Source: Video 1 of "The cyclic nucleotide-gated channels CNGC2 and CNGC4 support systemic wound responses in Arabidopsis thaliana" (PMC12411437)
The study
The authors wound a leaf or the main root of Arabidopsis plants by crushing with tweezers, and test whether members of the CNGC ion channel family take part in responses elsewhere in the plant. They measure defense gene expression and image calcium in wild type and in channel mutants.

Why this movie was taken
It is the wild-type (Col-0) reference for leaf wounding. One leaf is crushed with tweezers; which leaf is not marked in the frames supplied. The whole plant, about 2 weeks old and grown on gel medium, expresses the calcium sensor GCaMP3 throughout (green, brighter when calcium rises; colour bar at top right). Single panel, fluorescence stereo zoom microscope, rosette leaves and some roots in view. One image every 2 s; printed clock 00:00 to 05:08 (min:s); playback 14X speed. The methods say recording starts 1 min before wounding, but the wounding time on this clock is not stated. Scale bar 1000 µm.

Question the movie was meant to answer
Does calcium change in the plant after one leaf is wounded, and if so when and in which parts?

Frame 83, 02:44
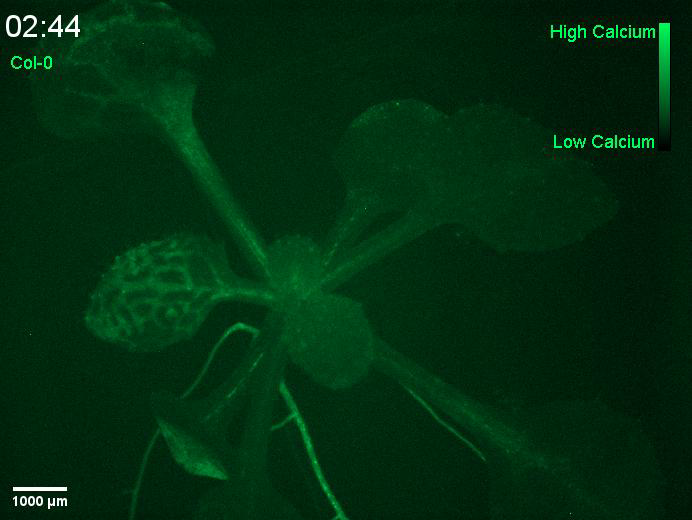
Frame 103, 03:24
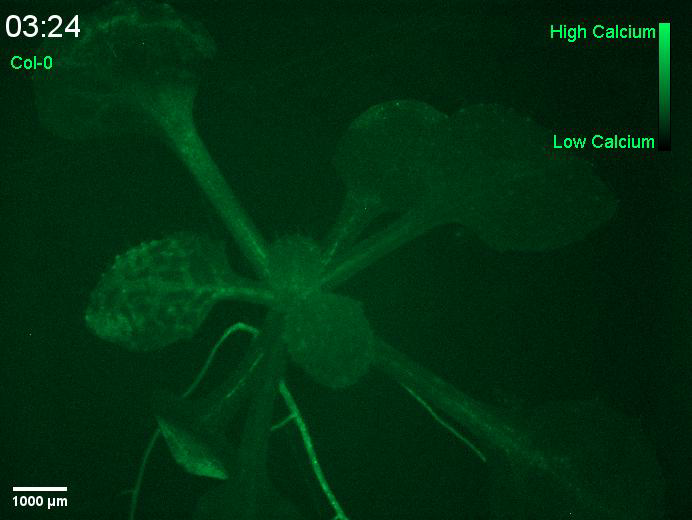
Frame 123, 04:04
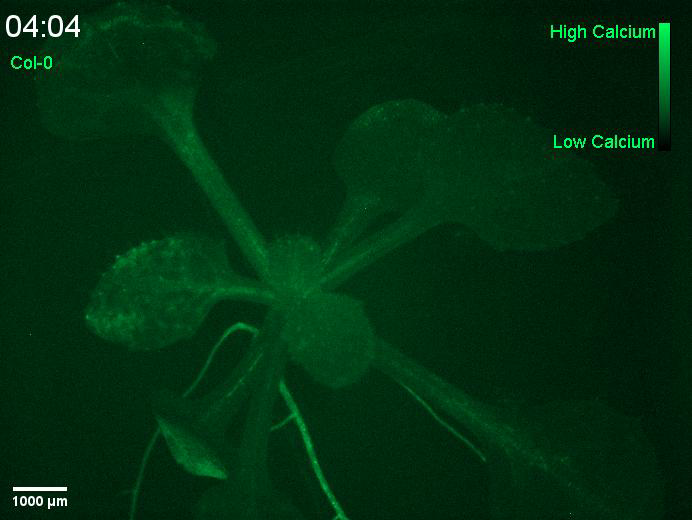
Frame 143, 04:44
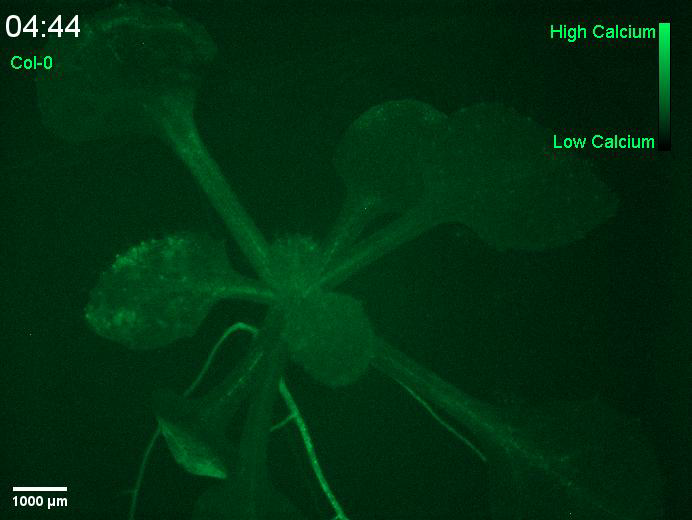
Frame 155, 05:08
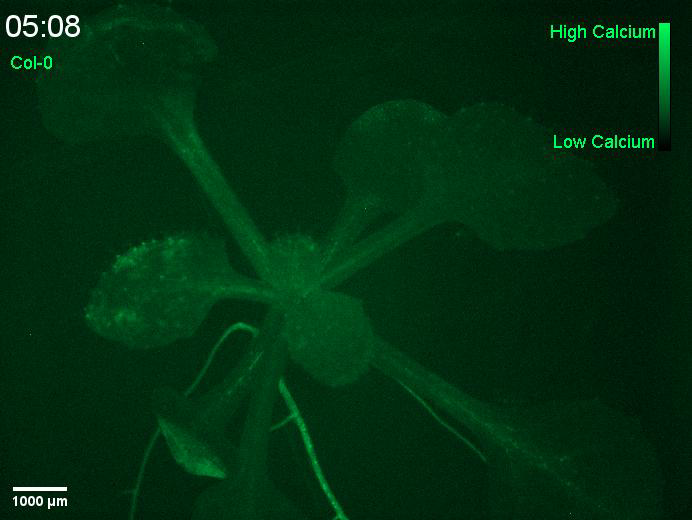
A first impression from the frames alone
Fixed marginal patches and points keep gaining calcium signal while the veins that fed them recover. Seen: after the vein net peaks near 02:16, the tip and then the upper margin become speckled. They go on rising as the veins fade, the tip until about 03:55 and the margin until about 04:44. The patches stay in place, and the margin carries a row of small, fairly regularly spaced bright points. The notes record the delay but leave the cell type and cause open. Known: xylem strands converge on hydathodes at leaf margins, and wound solutes can travel in xylem. Inference: the margin may be a collection point where solutes accumulate and prolong calcium entry. If so, it is a second, stationary response zone and not the tail of the wave. Alternatives are marginal epidermal or guard cells with their own slow response, or cells that cannot restore calcium.

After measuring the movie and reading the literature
Leaf-edge patches keep brightening after wound wave fades
In one plant, after one leaf was crushed, the veins of a neighbouring leaf lit up and faded while a few fixed areas near its tip and upper edge kept brightening for about two more minutes; this did not recur at the leaf edge in the five other movies checked, and its cause is untested.

When one Arabidopsis leaf is crushed, calcium rises along the veins of a neighbouring leaf, then in the tissue between them. The first reader saw parts of that leaf's tip and upper margin brighten after the veins faded, and proposed a zone where xylem solutes collect. The tests that would decide this (dye, anatomy, cell identity, wild-type replicates, an unwounded control) could not be run here.

The observation holds in this one leaf. Veins peak at 3.14 times baseline at 132 s and fall to 1.65, while the upper patch climbs from 2.26 to 3.54 and the tip patch from 2.15 to 2.97. The patches stay in place and the opposite leaf's mean is flat, although single pixels there reach 16.5 levels. Between 21 and 44% of patch pixels dip and rise again, against 5% in the central lamina. A clear second rise on mapped vein pixels is present in only 1 of 4 patches, and tissue beyond the veins exceeds the vein maximum in only 1 of 4. Blur could mix fading veins with filling loops elsewhere.

The interpretation is weaker. Late signal lies mainly within about 270 um of the edge, but lower and left margins stay quiet. The first rise is later farther from mapped veins in 4 of 4 patches, as expected of the slow distal wave already described (PMC9586480) and measured as wave width in the source. Lasting edge patches appear in 0 of 5 other movies; Video 5 has a faint, passing one, and Video 2 has late rises beside the midrib. None of the five repeats a wild-type leaf wound, and three end by about 258 s, so this is limited evidence of absence.

The points may be trichome bases. Video 11 resolves hairs whose bases stay bright after the lamina recovers. In Video 1, 9 of 29 late spots match earlier spots, against 9.5% by chance; 20 do not, and earlier spots on average do not exceed their former contrast. Regular spacing was not measured. Trichome bases are known to raise calcium when touched (PMC8904797).

The paper shows this movie only to 100 s after wounding and plots whole-leaf means, so the patches are hidden, though it reports slow recovery. Supplementary pages and Figure 4 were not opened.

What is left as new is small: fixed sectors that stay high or rise again, in 1 leaf here and beside the midrib in Video 2. The deposited replicates would show whether this recurs at any anatomical site.

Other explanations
Hydathode or xylem-end collection of solutes (about 0.12). For: late gain lies mainly within about 270 um of the edge in this leaf. Against: lower and left margins quiet; 0 of 5 other movies show lasting edge patches; Video 2 late areas are beside the midrib; Video 11 edge bands end at -2.6 to -3.5 levels. Untested by dye or anatomy, so not excluded. || Second release or second wave through veins (about 0.15). For: upper3 vein pixels dip and rise; one Video 2 area goes 25.9, 3.8, 17.1 levels; the young leaf in Video 1 goes 27.5, 8.0, 11.7 (box mean including background). Against: no second front seen, and 3 of 4 patches have little second rise on mapped veins. || Guard or pavement cells with a slow response (about 0.1): not resolvable at 18 um per pixel. || Cells that cannot restore calcium (about 0.05). For: leaf shifted about 3 px at wounding. Against: no rise before the vein wave. || Focus, drift or illumination (about 0.03): checks speak against it.

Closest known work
PMC9586480 (opened, passages), nearest: a fast vascular wave, then a slower distal wave that leaves the veins of unwounded leaves and slows with time, attributed to diffusion and bulk flow of amino acids. Same: order and vein-to-tissue delay. Left as new: fixed sectors that stay high or rise again, in 1 leaf; the passages read do not describe them. PMC8904797 (opened, passages): flicking a trichome raises calcium at its base, then in a ring. Same: trichome base responds with calcium. Differs: direct touch, not a distant wound. PMC12411437: the source. PMC10511701 (abstract only): touch raises calcium in leaf-tip trichomes. PMC10828190 and PMC12233906 (abstracts only): xylem-fed elicitors and electrical signals; hydathode immunity at margins; no marginal wound calcium in either abstract.

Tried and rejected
A first crop cut off the upper margin and was redone. The leaf shifted at wounding, so the post-wound pre-wave baseline was used; against the pre-wound value the larger patches still end at 2.4-3.3x. A whole-edge effect was rejected because lower and left margins are quiet. Fading veins mixed with filling loops explain much, but not all of upper3. Changing clock digits in Video 2 blobs were ignored. Box means in Video 5 include much background and are weak evidence of absence. Searches for marginal or hydathode wound calcium found no match.

